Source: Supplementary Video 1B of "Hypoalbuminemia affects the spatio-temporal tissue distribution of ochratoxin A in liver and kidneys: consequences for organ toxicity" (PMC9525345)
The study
The authors use two-photon intravital imaging in anaesthetised wild-type and albumin-knockout mice to ask how the level of serum albumin influences the distribution of the mycotoxin ochratoxin A (OTA), which binds strongly to albumin, in liver and kidney.

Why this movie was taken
It belongs to a set of three liver movies (wild-type, heterozygous, homozygous knockout). By file order this is the heterozygous mouse, with lowered serum albumin; the genotype is not printed in the frames. Red is TMRE, a marker of mitochondrial membrane potential given about 10 min before recording to show tissue morphology. Blue is OTA autofluorescence; the first few frames, before OTA, show basal tissue autofluorescence in this channel. OTA (5 mg/kg) was given as a tail vein bolus about 20 s after recording began. The compartments the authors measured are blood sinusoids, hepatocyte cytoplasm and bile canaliculi. Single panel; printed clock 0.0 to 122.0 min; scale bar 50 µm.

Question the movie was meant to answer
In which liver compartments does the OTA signal appear in this mouse, and how does it change over time?

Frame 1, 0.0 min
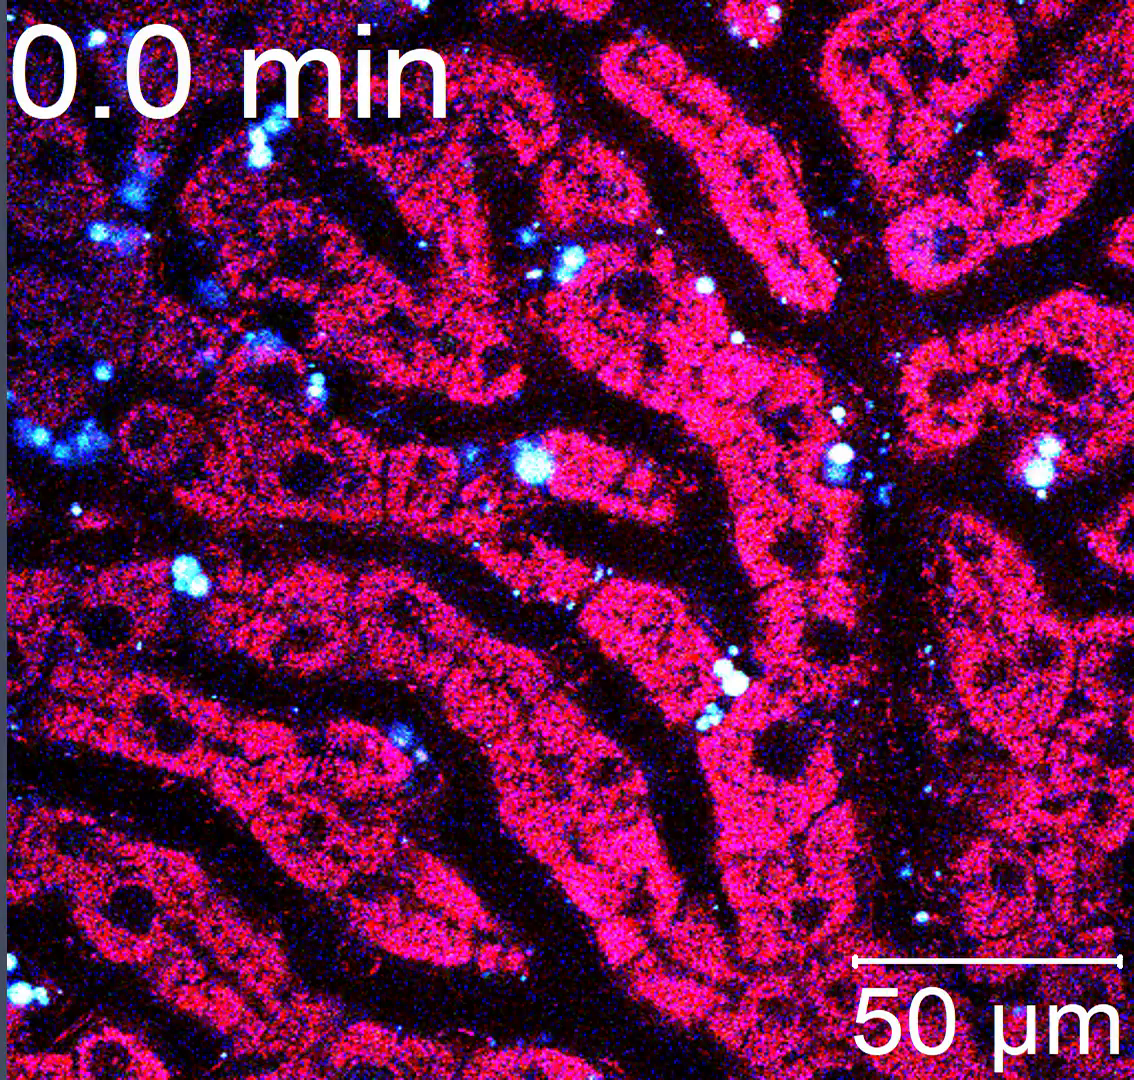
This is a living mouse liver, in which hepatocytes form plates one or two cells thick between blood sinusoids. Each hepatocyte takes up solutes from blood at its sinusoidal face and secretes into bile canaliculi, about a micrometre wide, sealed between neighbouring cells. Sinusoidal endothelium is fenestrated, so plasma albumin and its cargo reach the hepatocyte membrane directly. OTA travels mostly bound to albumin, and other work implicates organic anion transporters in its hepatocyte uptake and the canalicular pump MRP2 in its efflux (PMC3153260). With albumin lowered, as is likely in this mouse, a larger free fraction should be available for uptake; the movie tests how that shifts OTA between blood, cytoplasm and bile.

The tissue is now in its pre-toxin state. Hepatocytes hold TMRE in a dense, granular cytoplasmic pattern that spares the round nuclei, so their mitochondria are polarised. The sinusoids are dark and open, some converging on a wider vessel. Hepatocyte cytoplasm already has substantial basal signal in the OTA channel, probably largely NAD(P)H, about four times that of the sinusoids, so a small uptake will be hard to see there. Nuclei and the thin plate midlines where canaliculi run are darker. The bright droplets, many along sinusoid margins, precede OTA and so cannot be toxin; they are probably vitamin A stores in stellate cells, though their signal in a third, unlabelled channel means lipofuscin could contribute.

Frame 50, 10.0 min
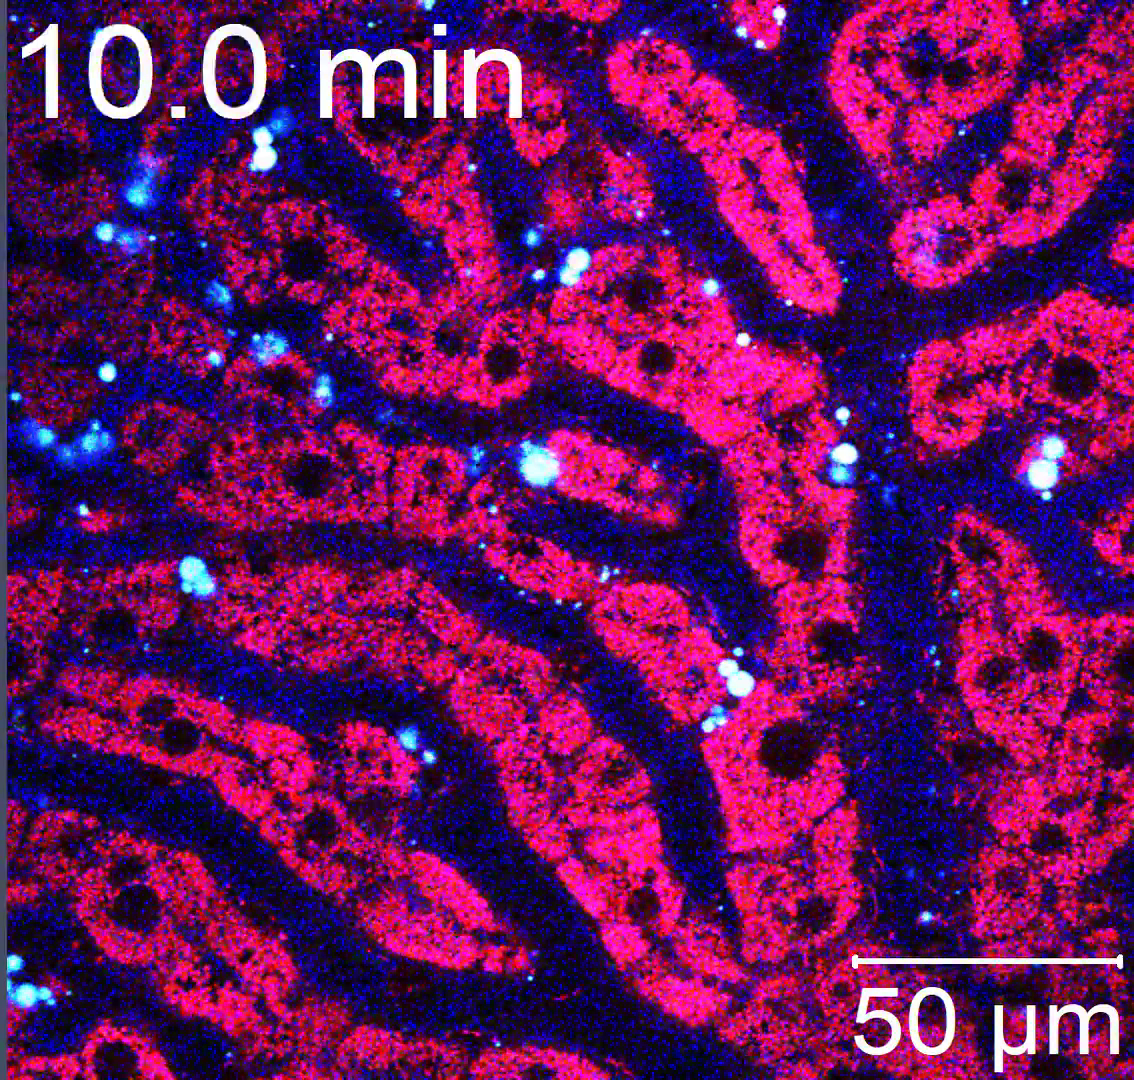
OTA has entered the liver's blood, stays mostly there, and a small part has crossed hepatocytes into bile. Toxin signal appears at 0.3 min in the sinusoids nearest the lower reach of the wider vessel while others are still dark, and within seconds all the perfused channels carry it. This matches a bolus travelling along paths with different transit times, although each image is also scanned line by line as the bolus arrives. The sinusoidal signal peaks at once and has lost about a fifth of its rise by 10 min.

Hepatocyte cytoplasm brightens by roughly 7% within the first minute, partly haze from blood but still rising as blood falls, so a little uptake is likely. The midline canaliculi follow with a delay: they barely change as blood fills, then climb from about 1 min to a maximum near 6 to 9 min, some 40% above their own starting level, with TMRE in the same places unchanged. This order, blood then hepatocyte then canaliculus, is what secretion into bile predicts; in mice given twice this dose, canaliculi also brightened transiently (PMC8166722). Free toxin not yet bound to albumin probably feeds this early pulse. Nuclei gain almost nothing, and hepatocytes keep their TMRE, so there is no sign of acute depolarisation.

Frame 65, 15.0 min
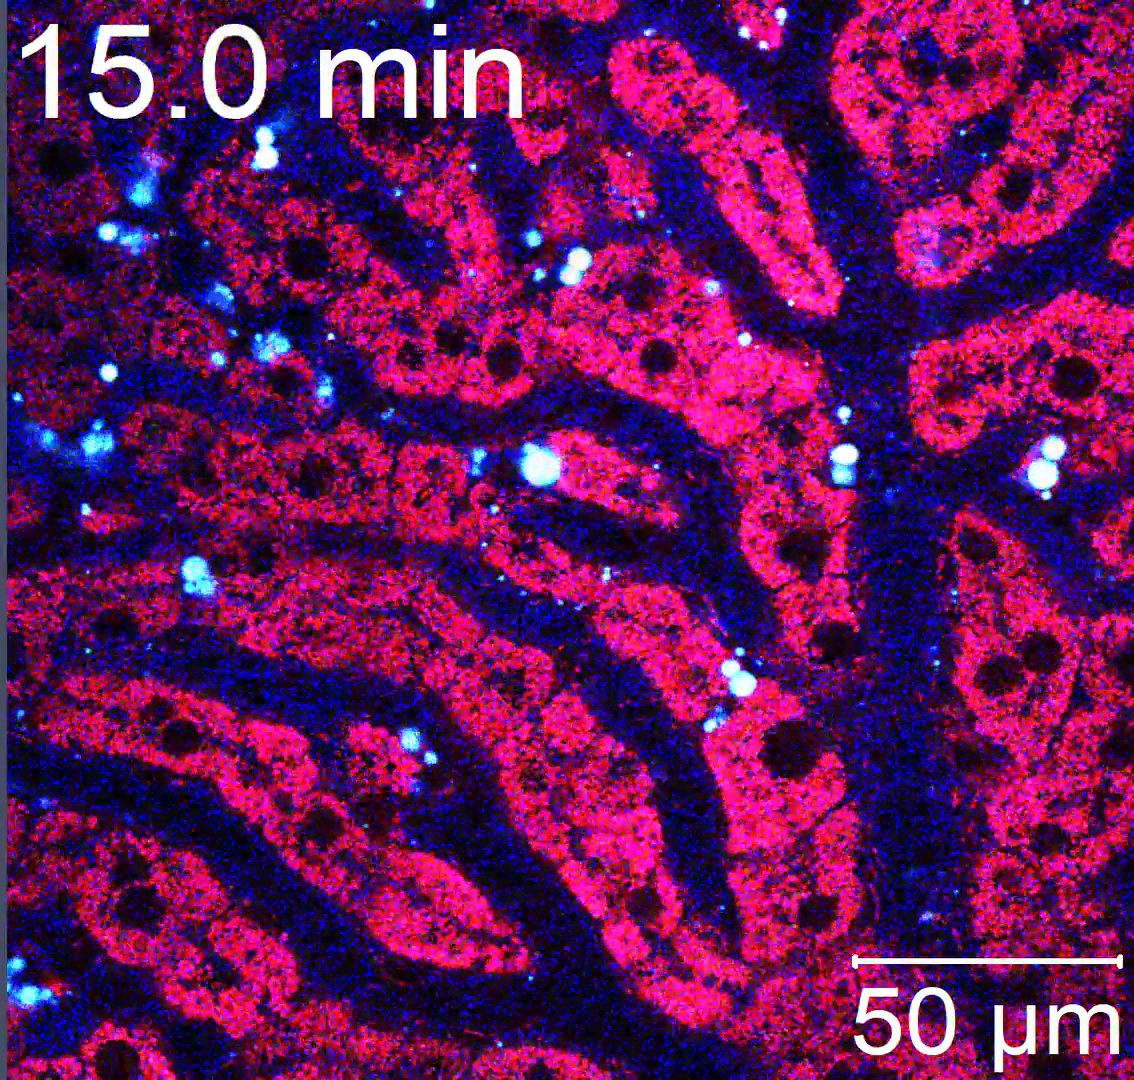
The liver is in a slow phase of OTA handling: toxin stays in the circulating blood, and the sinusoids and wider vessel hold nearly the same signal from 10 to 15 min, with at most a few per cent lost. Hepatocytes are therefore not stripping OTA rapidly from the blood passing them, even through a fenestrated endothelium. Probably the remaining albumin rebinds most of the toxin, so only a small free pool is available to uptake transporters. Return of OTA from other tissues could also help hold the blood level steady.

The bile canaliculi keep most of the toxin signal they gained earlier and are just past their maximum. Their midlines no longer stand out as dark lines in the OTA channel as they did before the dose; they are close to the blood in brightness. A near-steady canalicular level suggests that secretion and bile flow almost balance. Hepatocyte cytoplasm gains nothing further and nuclei remain dark. Mitochondria keep their granular TMRE, and the few nuclei that become clearer or fainter fit a slight focus shift rather than a cellular response.

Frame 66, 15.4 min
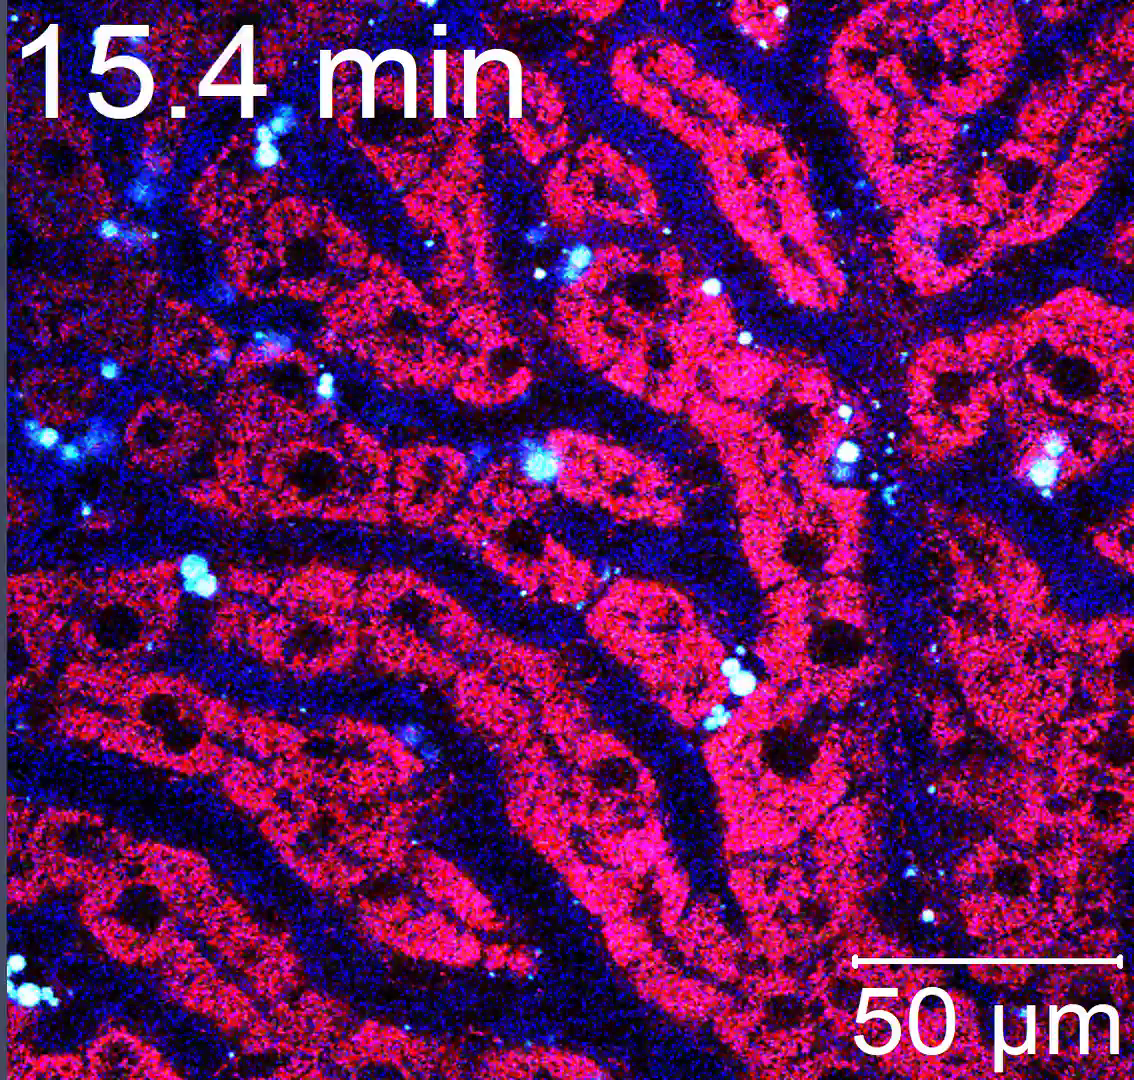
OTA handling has not visibly changed in these 24 seconds: the toxin still fills the sinusoids and wider vessel at about the same level, as expected while circulating albumin probably keeps rebinding most of it. What differs is the tissue depth being sampled. Nuclei come into view in several hepatocytes and fade in others, plate outlines shift, and some droplets dim or blur as small ones appear beside the wider vessel. So many coordinated changes in under half a minute fit a small axial shift, probably from breathing or a focus adjustment, rather than hepatocytes swelling or droplets losing their contents.

The new plane gives a second sample of the same state. Here too the hepatocytes keep granular TMRE, so their mitochondria remain polarised, and their nuclei exclude most of the toxin signal. The midline canaliculi cut in this plane carry the same raised OTA signal as those seen before the shift, so the toxin in bile is a property of the plates in general and not of one favourable section.

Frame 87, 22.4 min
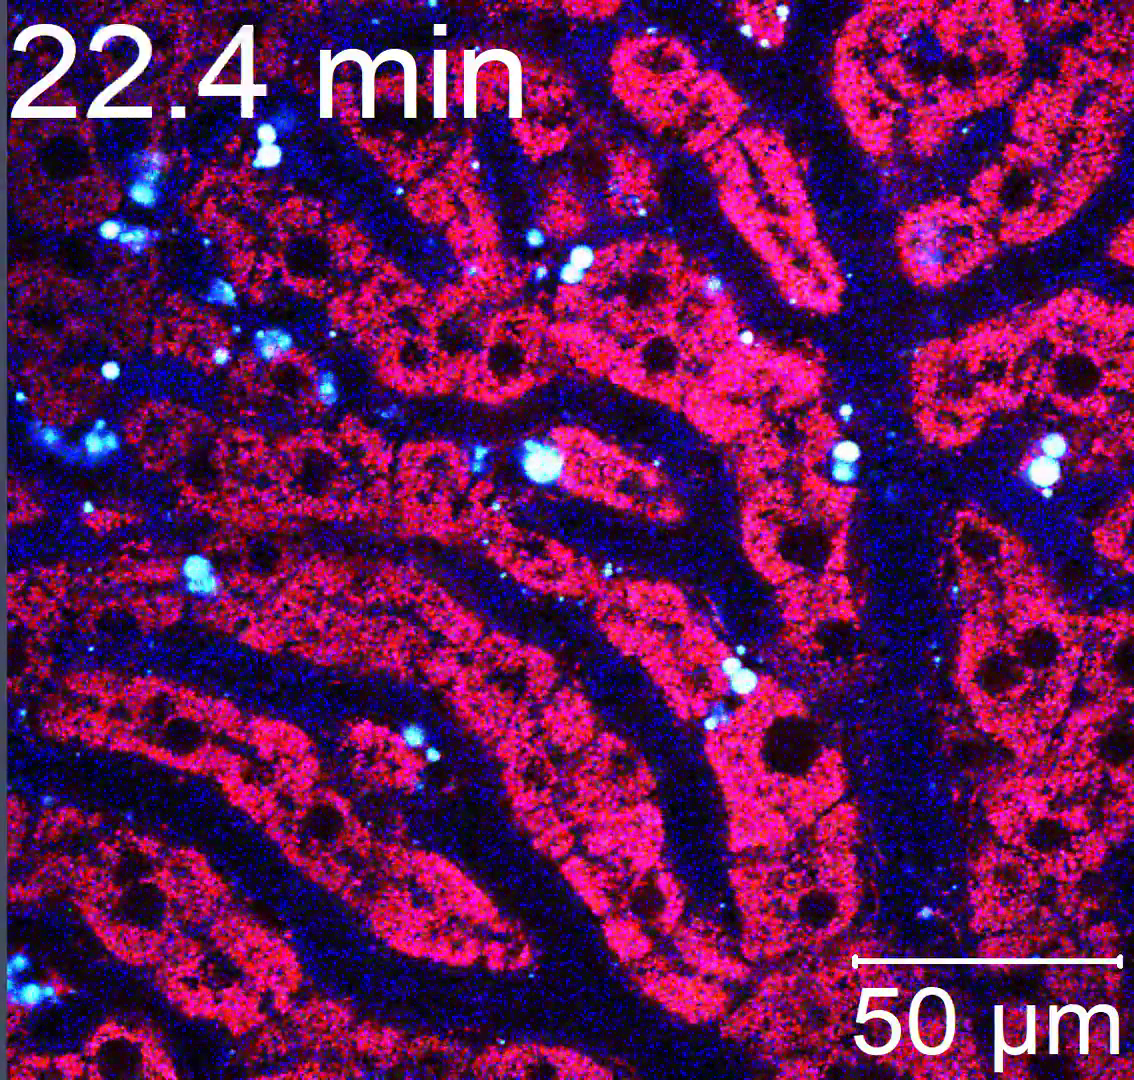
Blood and bile are both slowly losing OTA. Signal in the sinusoids is about 5% of its rise lower by 22.4 min than at 15.4 min, as a gradual fade, and the blood remains the main toxin compartment. The midline canaliculi fall faster, losing about a quarter of what they had gained. Bile flow is therefore probably carrying the early pulse of toxin away faster than hepatocytes secrete more, as would happen once most of the remaining OTA in plasma is held by albumin. In wild-type mice given OTA, canalicular signal likewise rose and then cleared (PMC8166722).

Hepatocytes do not visibly accumulate what the blood loses: their cytoplasm has slipped back to about its pre-toxin level and nuclei stay dark. Cytoplasm and blood fade by similar small amounts, so somewhat weaker detection could contribute to both. The focal plane also drifts: the wider vessel's lumen opens up as small droplets beside it leave view, and nuclei change in several plates. A hazy patch in one hepatocyte plate near the vessel is isolated and probably an out-of-focus droplet, not general uptake. Mitochondria remain polarised.

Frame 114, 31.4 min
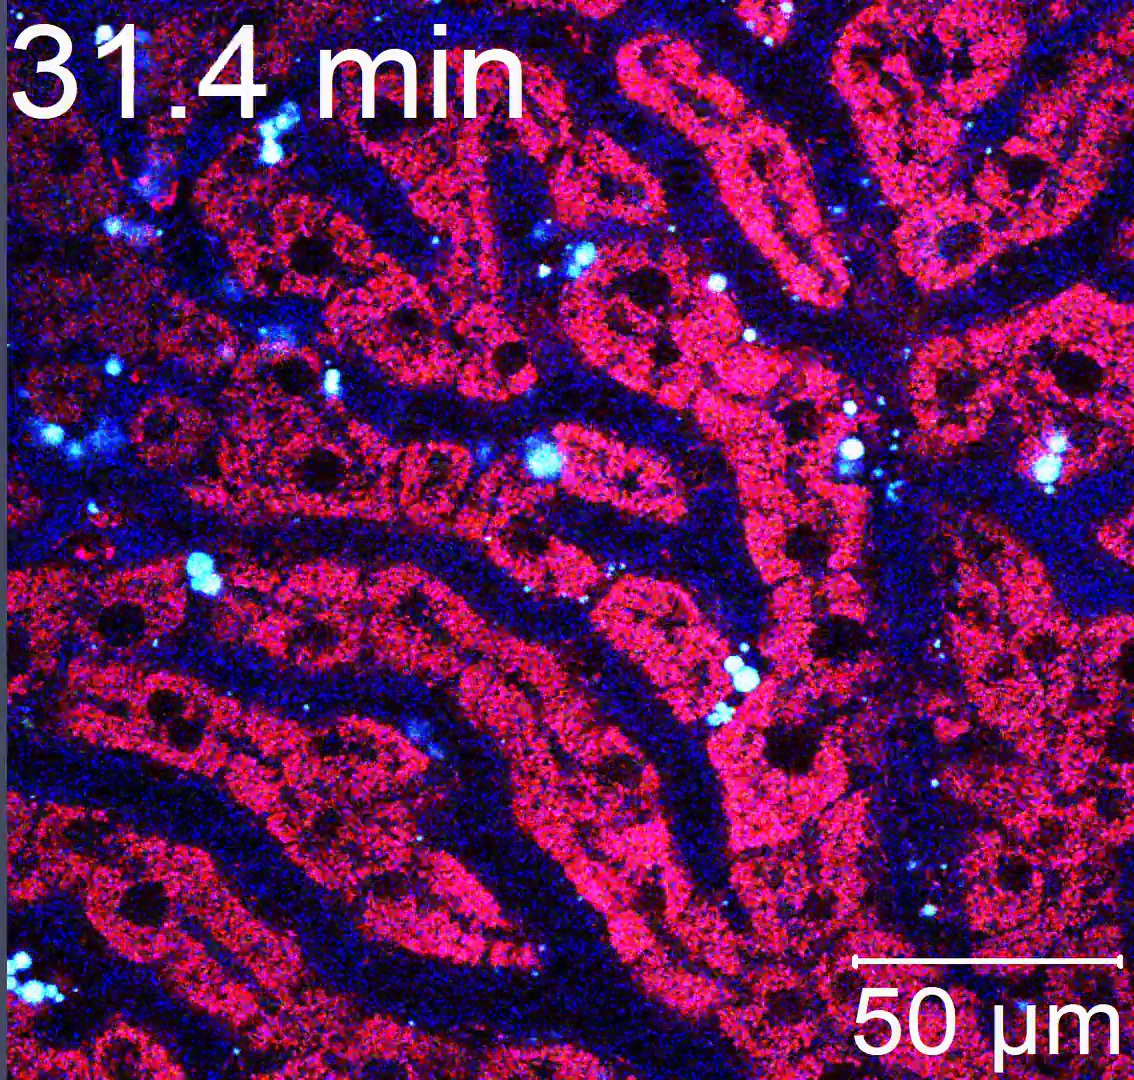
OTA is still held mainly in the blood, which loses very little over these nine minutes. The sinusoids and wider vessel remain filled with toxin signal, and at 31.4 min some channels look at least as bright as at 22.4 min, although the average is a shade lower. The tissue moves abruptly between depths near 23 and 30 min: small droplets beside the wider vessel leave and return while nuclei change in the same plates. A near-steady blood level fits continued buffering by the remaining albumin, probably with removal slow or partly offset by OTA returning from other tissues.

The canaliculi go on clearing. Their OTA signal is now only about half of its earlier rise above the pre-toxin level, so the pulse of toxin that hepatocytes secreted is washing out with a half-time of around 20 min while blood barely changes. Bile is therefore no longer being supplied at the early rate. Hepatocytes show no general gain of toxin in their cytoplasm, and nuclei exclude it. Granular TMRE persists, so mitochondria remain polarised.

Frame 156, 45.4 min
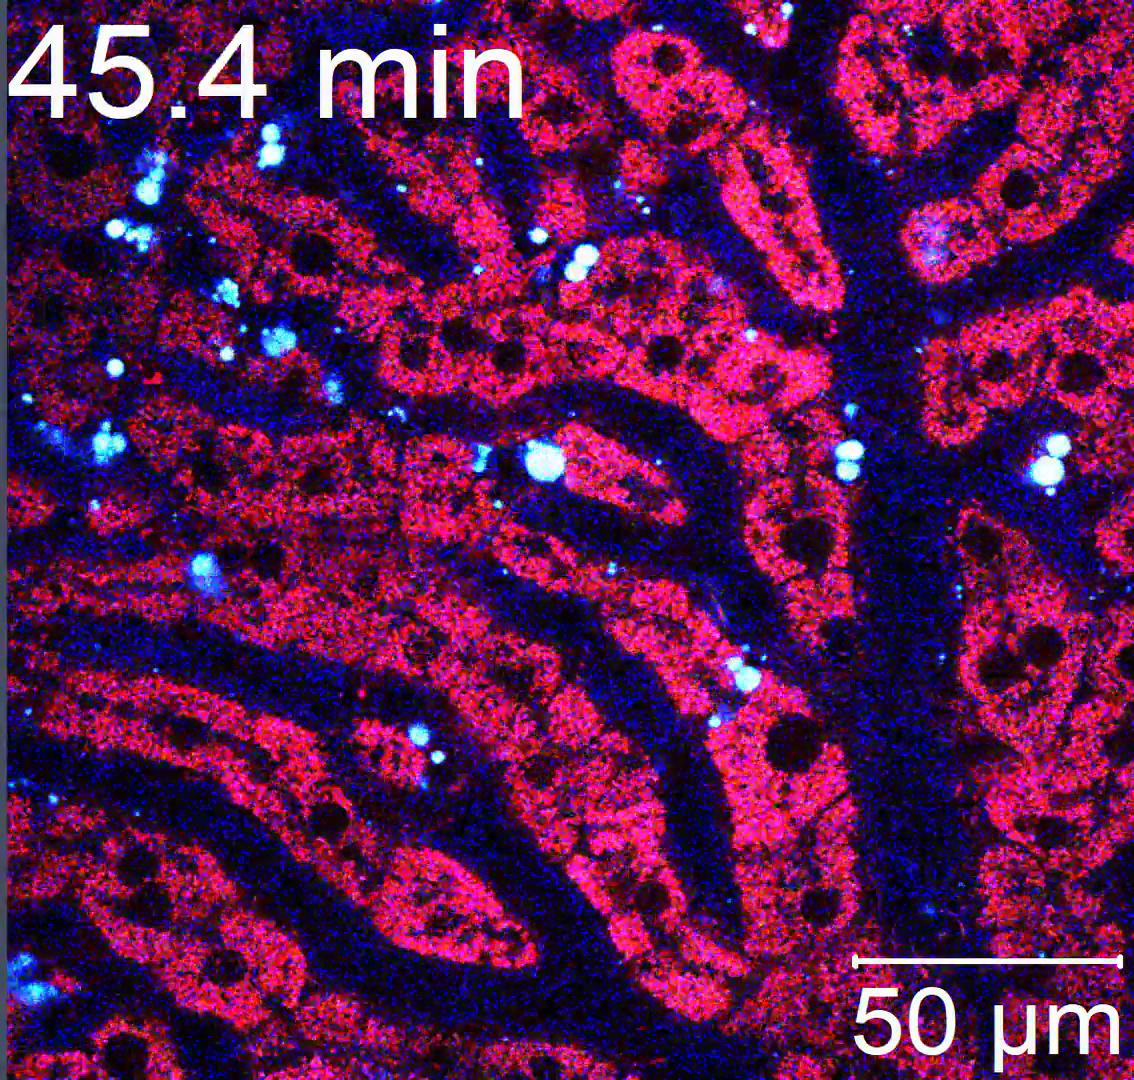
The blood is still the main OTA compartment, but it is losing toxin: about a seventh of its remaining rise goes between 31.4 and 45.4 min, falling steadily through the interval. This fits slow loss of the small free pool while the remaining albumin retains most of the toxin. Cytoplasm in the OTA channel falls too, to a little below its pre-toxin level, so some of the fade may be weaker detection. The imaged depth also creeps and then jumps at about 45 min: the vessel lumen opens as overlying tissue haze clears, new nuclei appear, and single droplets resolve into sharp pairs. The droplets' brightening is therefore probably focus rather than toxin loading.

The canaliculi have lost most of their OTA and stand out again as dark midlines, only slightly above their pre-toxin level, so secretion no longer keeps pace with bile flow. A small TMRE-positive body creeps about 10 µm along a sinusoid wall from 31.7 to 34.7 min and is then gone, probably a crawling leukocyte. The hazy patch in one plate beside the vessel persists, its identity open. Hepatocytes keep granular TMRE, so nothing suggests widespread mitochondrial depolarisation.

